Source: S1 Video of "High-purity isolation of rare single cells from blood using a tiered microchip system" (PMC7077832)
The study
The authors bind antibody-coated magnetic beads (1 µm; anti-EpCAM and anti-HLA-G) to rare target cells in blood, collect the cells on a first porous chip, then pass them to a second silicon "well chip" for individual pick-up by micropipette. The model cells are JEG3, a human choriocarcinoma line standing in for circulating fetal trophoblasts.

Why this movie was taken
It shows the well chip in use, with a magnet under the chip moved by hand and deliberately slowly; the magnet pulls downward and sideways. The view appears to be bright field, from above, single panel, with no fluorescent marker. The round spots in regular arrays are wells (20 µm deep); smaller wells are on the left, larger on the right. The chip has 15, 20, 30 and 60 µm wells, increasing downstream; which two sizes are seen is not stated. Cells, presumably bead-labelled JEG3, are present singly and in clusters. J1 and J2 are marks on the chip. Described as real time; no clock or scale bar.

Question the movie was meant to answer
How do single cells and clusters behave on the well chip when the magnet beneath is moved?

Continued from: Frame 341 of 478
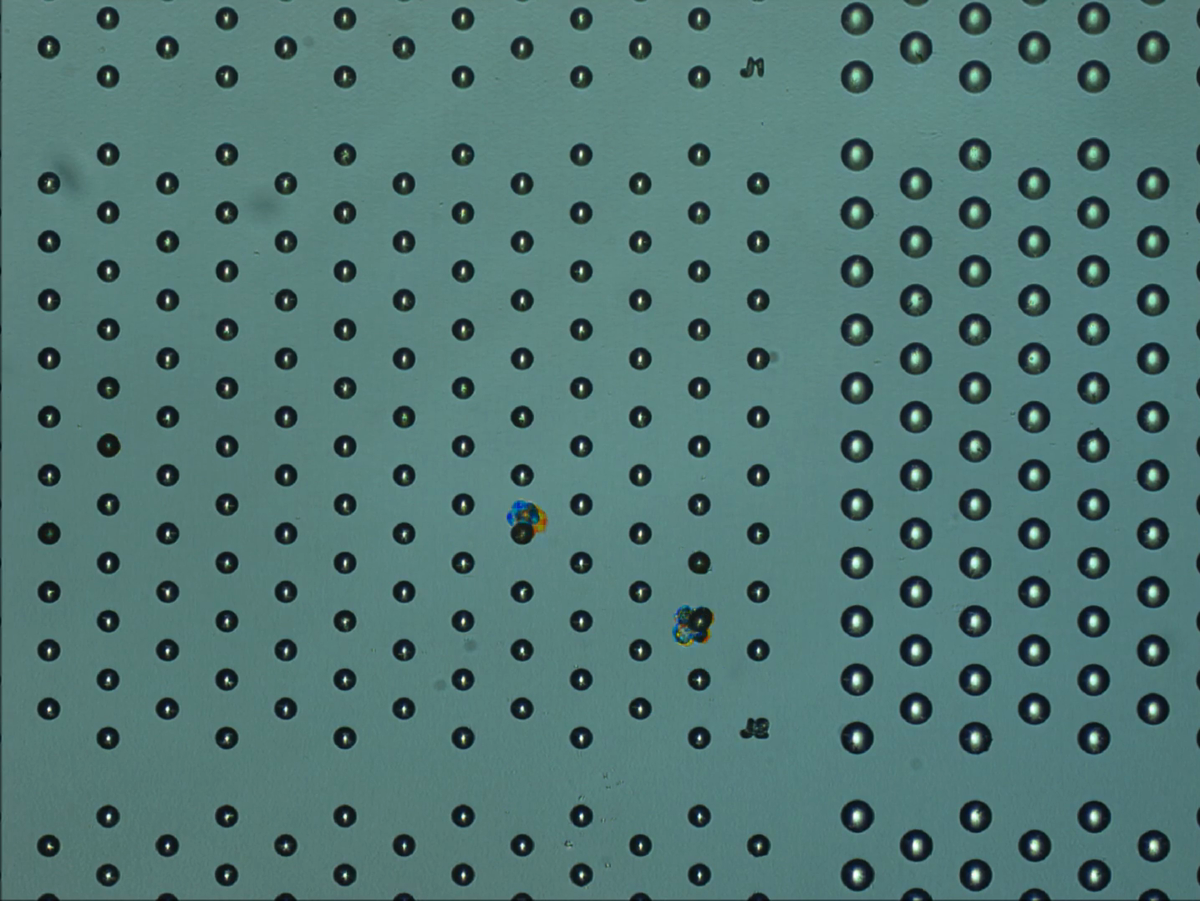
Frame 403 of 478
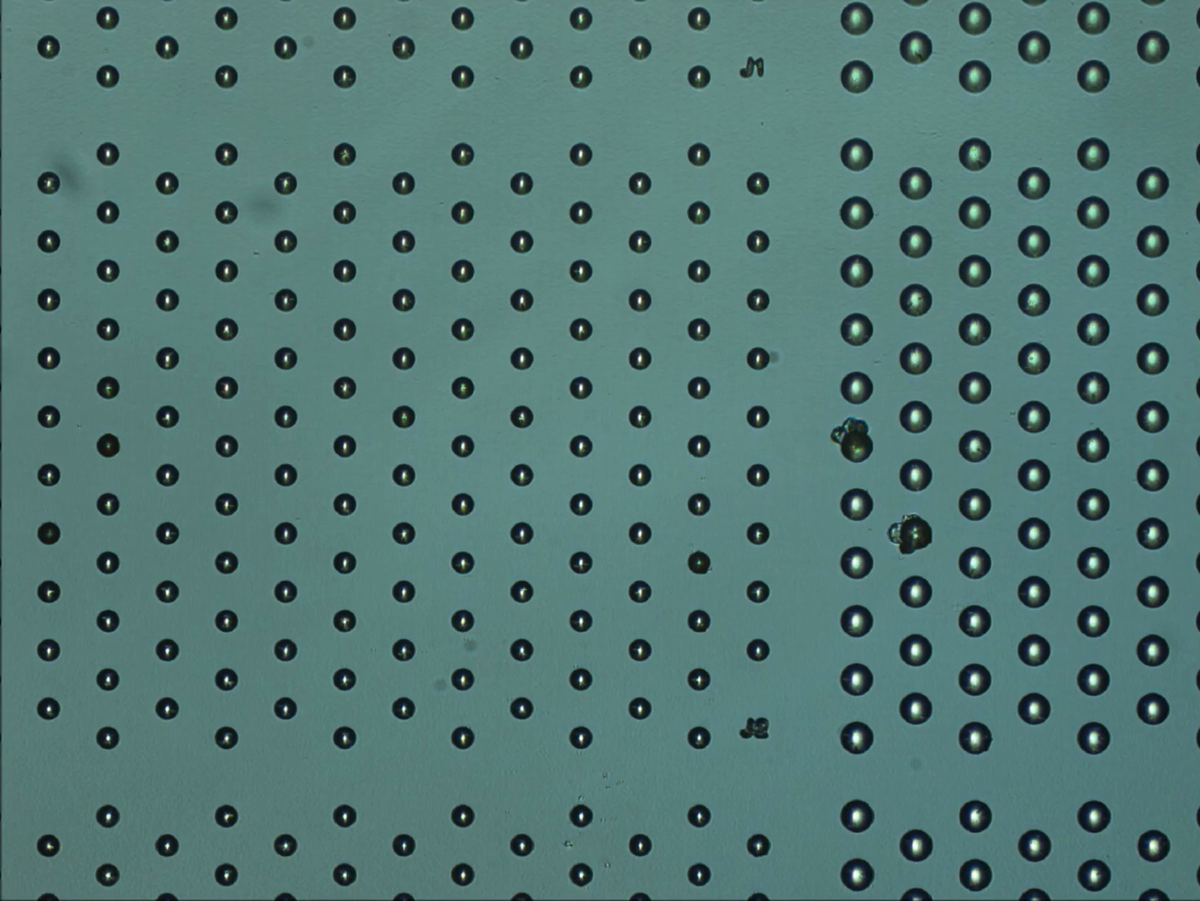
The magnet now carries both clusters out of the small-well field and into the larger wells, which take in more of each cluster. The cluster farther from J2 breaks free first and races past several small wells without being caught, which supports the idea that capture needs a slow crossing. The J2 cluster swings about its well, then follows. Both next slow and veer toward J1, probably because the hand-held magnet changed direction, then turn again toward the larger wells. The J2 cluster passes the first larger column and stops in the second; the other stops in the first.

Both wells darken, while a few cells remain outside on the side each cluster came from. Probably the leading cells dropped in and their neighbours stayed attached at the rim. With the same depth but a wider mouth, these wells can seat more cells side by side. Both clusters then stay put, but brief stillness does not prove retention. The vacated small wells clear, whereas the singles' wells stay dark, so the pull moved the clusters on without dislodging the singles.

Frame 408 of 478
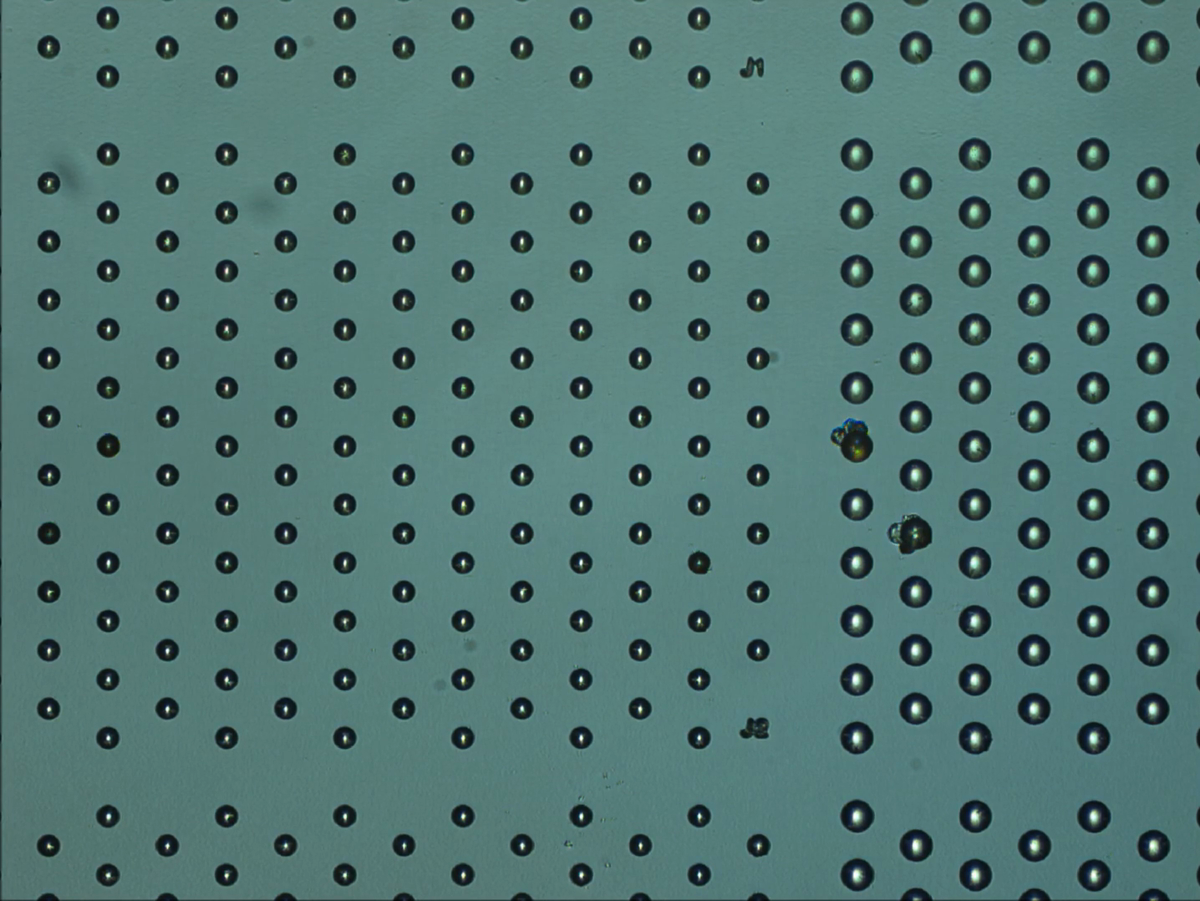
The larger wells continue to hold both clusters, with no net travel: each stays over its darkened well with some of its cells outside the rim. Both singles' small wells also stay dark.

The cluster in the first larger column is not quite still, however. Its exposed cells shift by up to about a tenth of a cell width toward their well during the interval and gain strong colour fringes, while the J2 cluster and the empty wells beside it show neither. Fringes of this kind appear when something moves between the colour exposures of one image, so this cluster is probably rocking at the rim as the magnet tugs its beads. Its cells keep their neighbours, and no loose cell appears. The sideways pull on the beads is therefore probably not zero, but the interval is too short, and that pull too uncertain, to show that these wells retain clusters better than the small ones did.

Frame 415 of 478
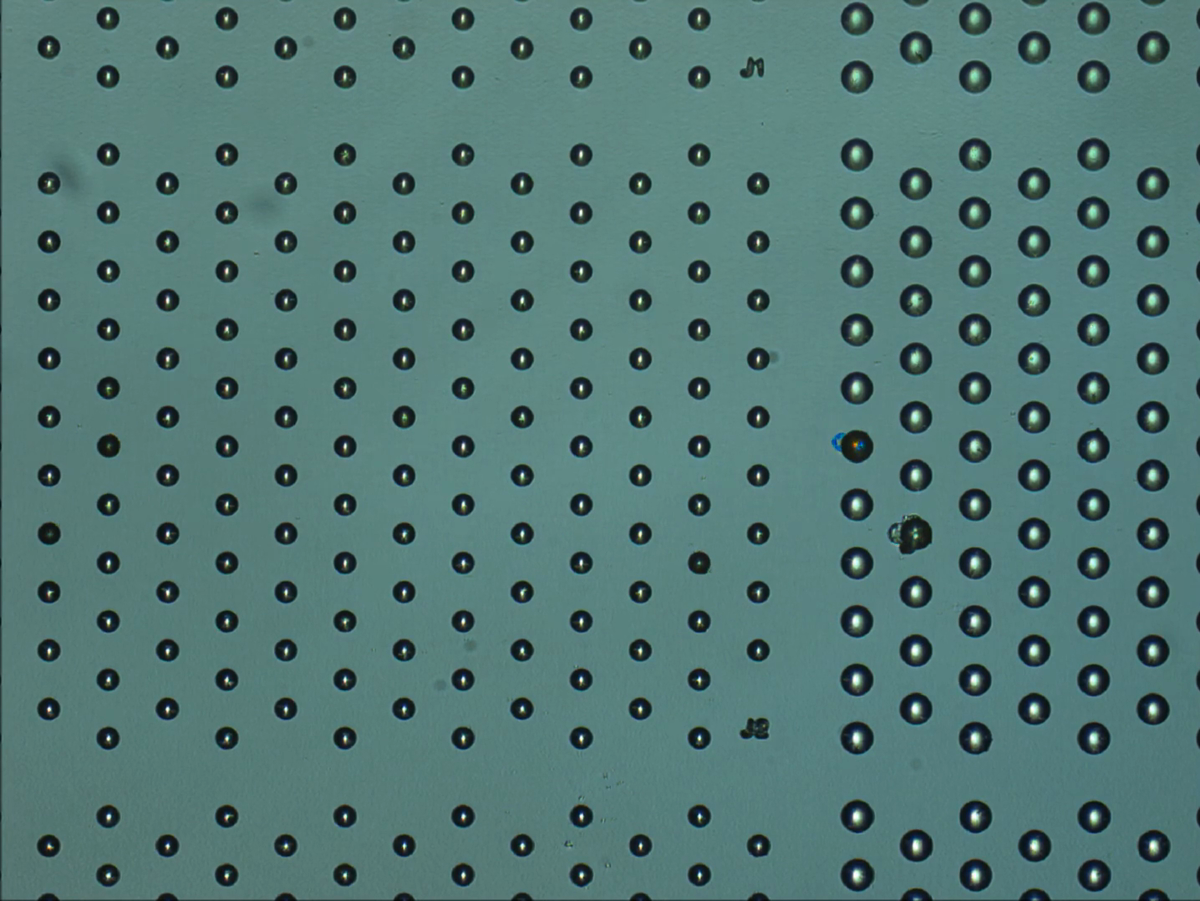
The larger well now swallows the cluster in the first larger column. Its exposed cells stay at the rim at first, then at the end of the interval nearly all of them are gone from outside the well. The picture is renewed about every nine frames, so the drop took no longer than roughly that, but its exact speed is not recorded. No loose cells appear nearby, so they probably folded over the rim and dropped in as a group, still joined to the cells already seated, rather than being torn off.

One rounded piece the size of a small cell still shows on the side away from the larger-well field, at a place on the rim where no cell sat before. It appears in only part of the image's colour exposures, so this was probably the last cell slipping in while the picture was being taken.

A hold-then-slip entry fits a downward magnetic pull on beaded cells that overcomes rim friction once the cluster turns or its cells repack. The wider mouth probably leaves room for that, which the small wells did not. The J2 cluster keeps its cells outside its own well, perhaps because its packing or bead load differs. Both singles' wells stay dark.

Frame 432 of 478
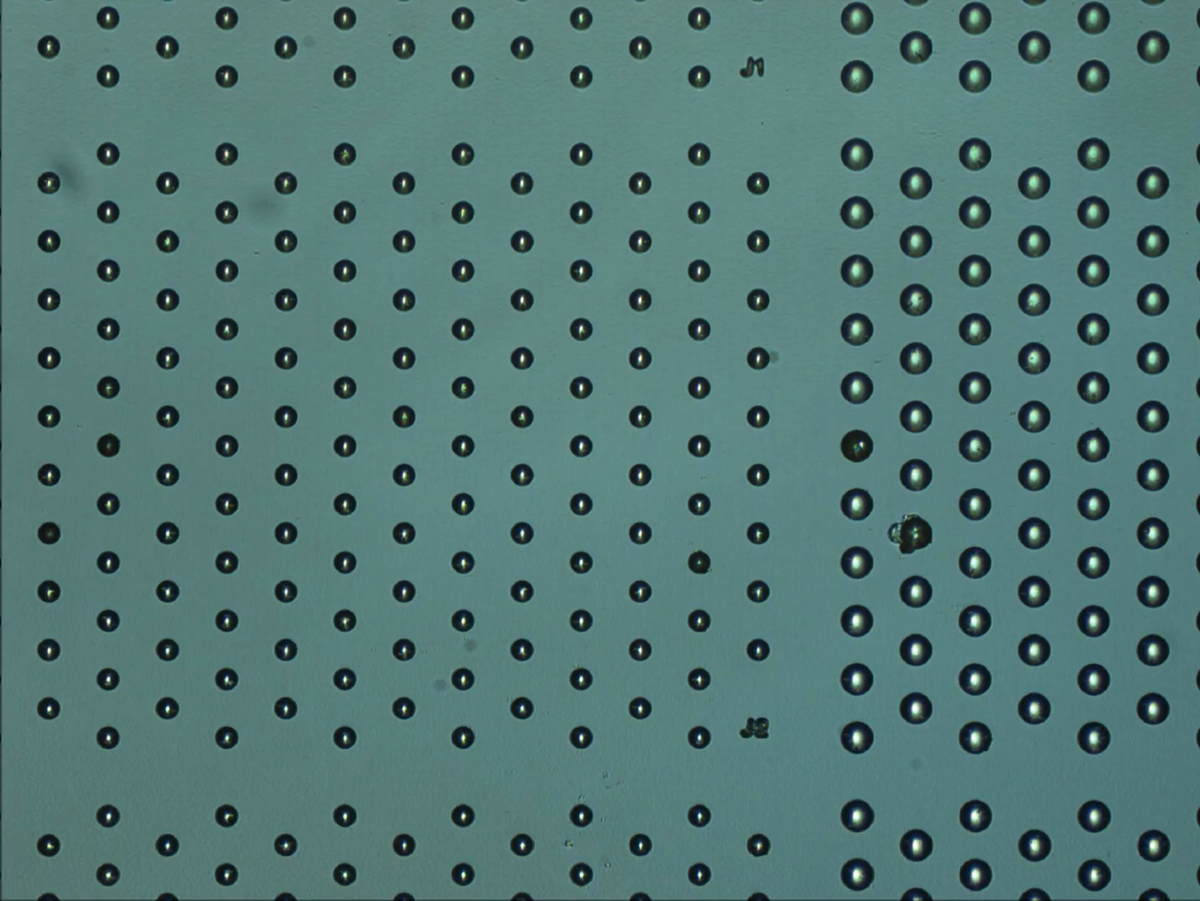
The larger well now holds the whole cluster in the first larger column, with nothing left outside its rim. The well is dark apart from a small off-centre glint, so the cells seem to fill most of the mouth. No loose cell appears nearby, which fits entry as a joined group, though contacts inside the well cannot be seen.

The last rounded piece seen at the rim is gone by the next renewal of the picture, about nine frames later, and the fringes in the well go with it. Its apparent stillness in between only reflects the held image. It was probably the last cell, recorded while dropping in, so entry was complete by about frame 424 and the seated cells then lie still.

The J2 cluster stays half-seated with the same cells outside, so a wider mouth alone does not ensure full entry; packing, orientation or bead load probably matters too. Both singles' wells remain dark.

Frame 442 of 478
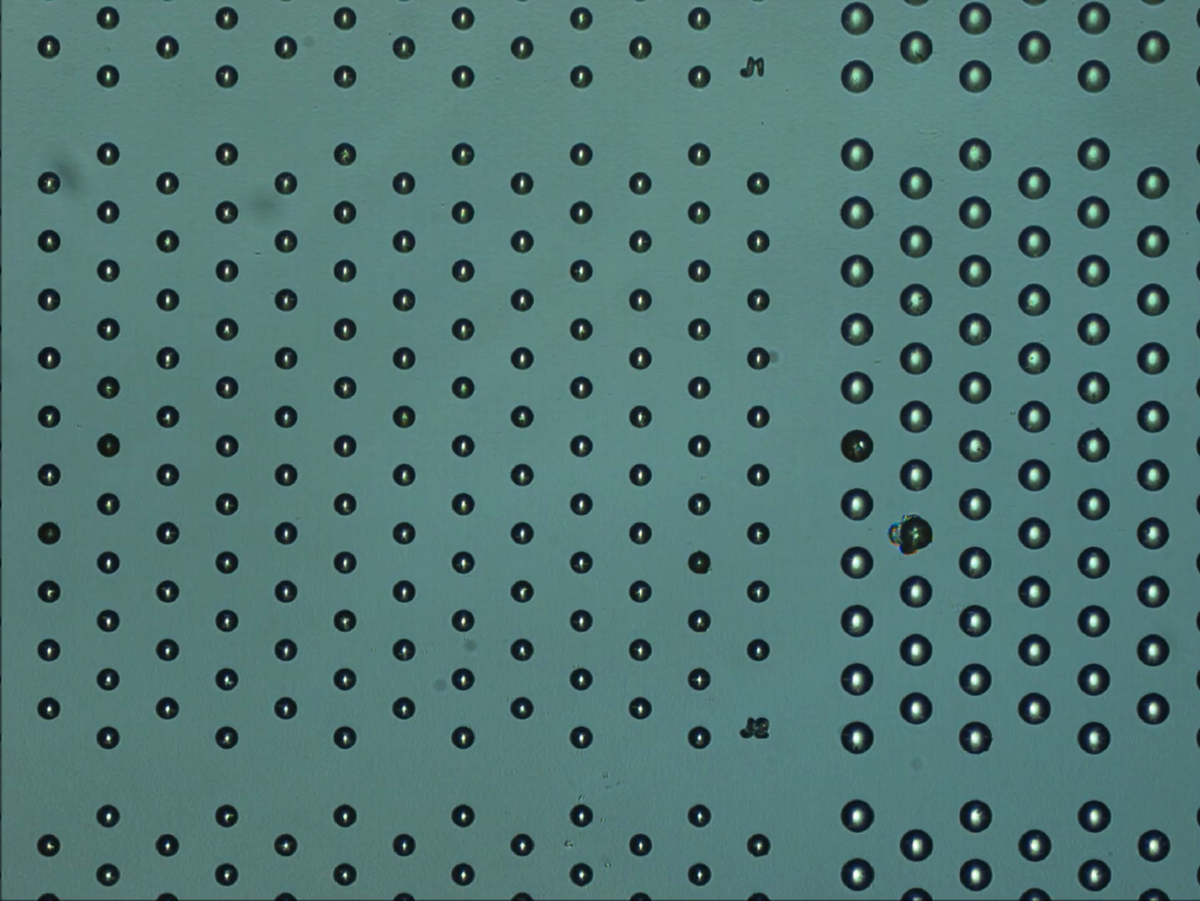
The cluster nearest J2 starts to shift at its larger well after a long hold, while the other captured cells stay down. Its exposed cells keep their place for most of the interval. Then, in the last image, the rounded cell on the small-well side and the dark lobe at the rim toward J2 move by up to about a tenth of a cell width toward J2 and around the rim, and gain strong colour fringes, while neighbouring wells stay fixed and clean. Such fringes arise when something moves between the colour exposures of one image, so the cells were probably still moving as it was taken.

Some cells remain outside the well and the cluster has not left it, so this could be rocking under a changed magnetic pull or the first stage of folding inward, as the other cluster did after a similar hold. No loose cell appears nearby, which gives no sign of shedding.

The fully seated cluster and both singles remain in their dark wells, so whatever moved the half-seated cluster did not dislodge cells below the rim.

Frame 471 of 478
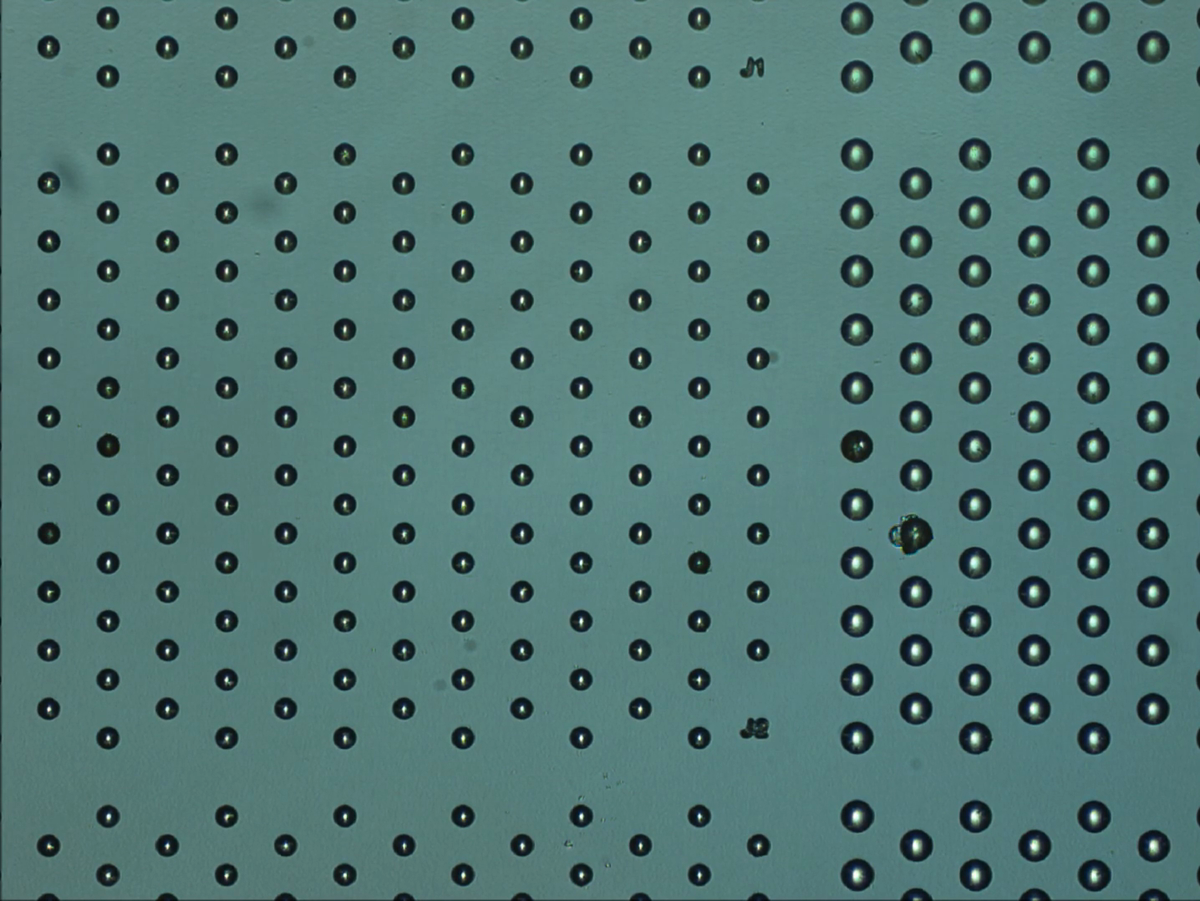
The J2 cluster turns at its larger well without entering or escaping. Its exposed cells swing around the rim: the rounded cell on the small-well side ends about a sixth of a single cell's width nearer J2, and the dark lobe slides along the rim toward the larger-well field. They hold this new position, then ease partly back by the end, while neighbouring wells do not move. The shift begun in the last note was therefore a real and lasting movement, but it led neither to folding inward nor to release.

The seated cells probably anchor the exposed ones through intact cell contacts and perhaps bead bridges, and act as a hinge about which the rest can swing. Crowding in the mouth may keep them out. No loose cell appears nearby.

The other cluster's well and both singles' small wells stay dark, so all remain captured. Some sideways pull or liquid movement thus still acts on the exposed cells while the seated ones hold, although its strength is unknown and this remains a weak test of how firmly the larger wells retain cells.

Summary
Magnetic beads bound to surface proteins let an outside magnet move these presumably JEG3 cells passively, while well rims, drag and weak surface contact resist. No clock is shown, so times are frame numbers, and the picture is renewed only about every nine frames. Two singles and two clusters stayed parked among the small wells at first. The far-left single began turning in place at about frame 40, and all four were rocking slightly by about frame 67. By frames 94–95 all were moving together toward J1, and during 95–157 most reversed direction, as expected of a hand-moved magnet.

The single nearer the larger wells lodged in a small well by 157, and the other vanished into one by 222. Small wells caught both clusters only temporarily (about 157–341), probably by one dipped cell, and the magnet later pulled them free. By 403 both had reached larger wells. The mouths differ in width by a factor that best fits 20 and 30 µm. One cluster dropped in at about 415 and was fully inside by 424. The other was still half-seated at 471, after its exposed cells had swung slightly around the rim. The singles' wells remained dark. Neither cluster visibly shed a cell.

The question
The movie answers this partly. Single cells slide, miss off-centre openings, then sink into small wells and stay (frames 157, 222 and 471). Clusters move as units, are caught and released by small wells (222–341), race past others, and stop in larger wells (403). One enters wholly (415–424), while the other stays half-seated. Behaviour therefore depends on size, and probably on depth below the rim and crossing speed. In the paper's companion retrieval movie the same four wells are dark at the start and turn bright after a pipette visits them, which supports their having held cells.

Only two singles and two clusters were followed. The magnet's position is not visible, liquid flow is not excluded, and bead load is unmeasured. Retention in the larger wells was only weakly tested: late on, exposed cells of the half-seated cluster shifted by about a sixth of a cell width, so some pull or flow remained, but its strength is unknown.

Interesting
1. The clusters stayed whole through repeated catching and tugging. This could reflect strong cadherin contacts or beads bridging neighbours. I am fairly sure of the cohesion but unsure of its cause. Chelating calcium or blocking E-cadherin, and comparing clusters labelled with few or many beads, would separate these.

2. One cluster's exposed cells rocked at the rim and then disappeared into the well within roughly one picture renewal, about nine frames, while the other cluster stayed half-seated. Cells may repack past a threshold set by their stiffness, contacts or orientation. The contrast is clear, but its cause is a guess, and the slow renewal hides the true speed of entry. Membrane dyes with fast side-view or confocal imaging, with and without myosin inhibition, would test it.

3. Cells turn before they slide: the far-left single rotated by about 36 degrees between about frames 31 and 53 with its centre almost fixed, while the other single hardly turned. This suggests an uneven bead coat and perhaps patchy EpCAM or HLA-G. I am fairly sure of the turning, but its cause is a guess. High-resolution bead tracking, with fluorescent antibody maps of the same cells, would check whether off-centre bead load predicts turning.

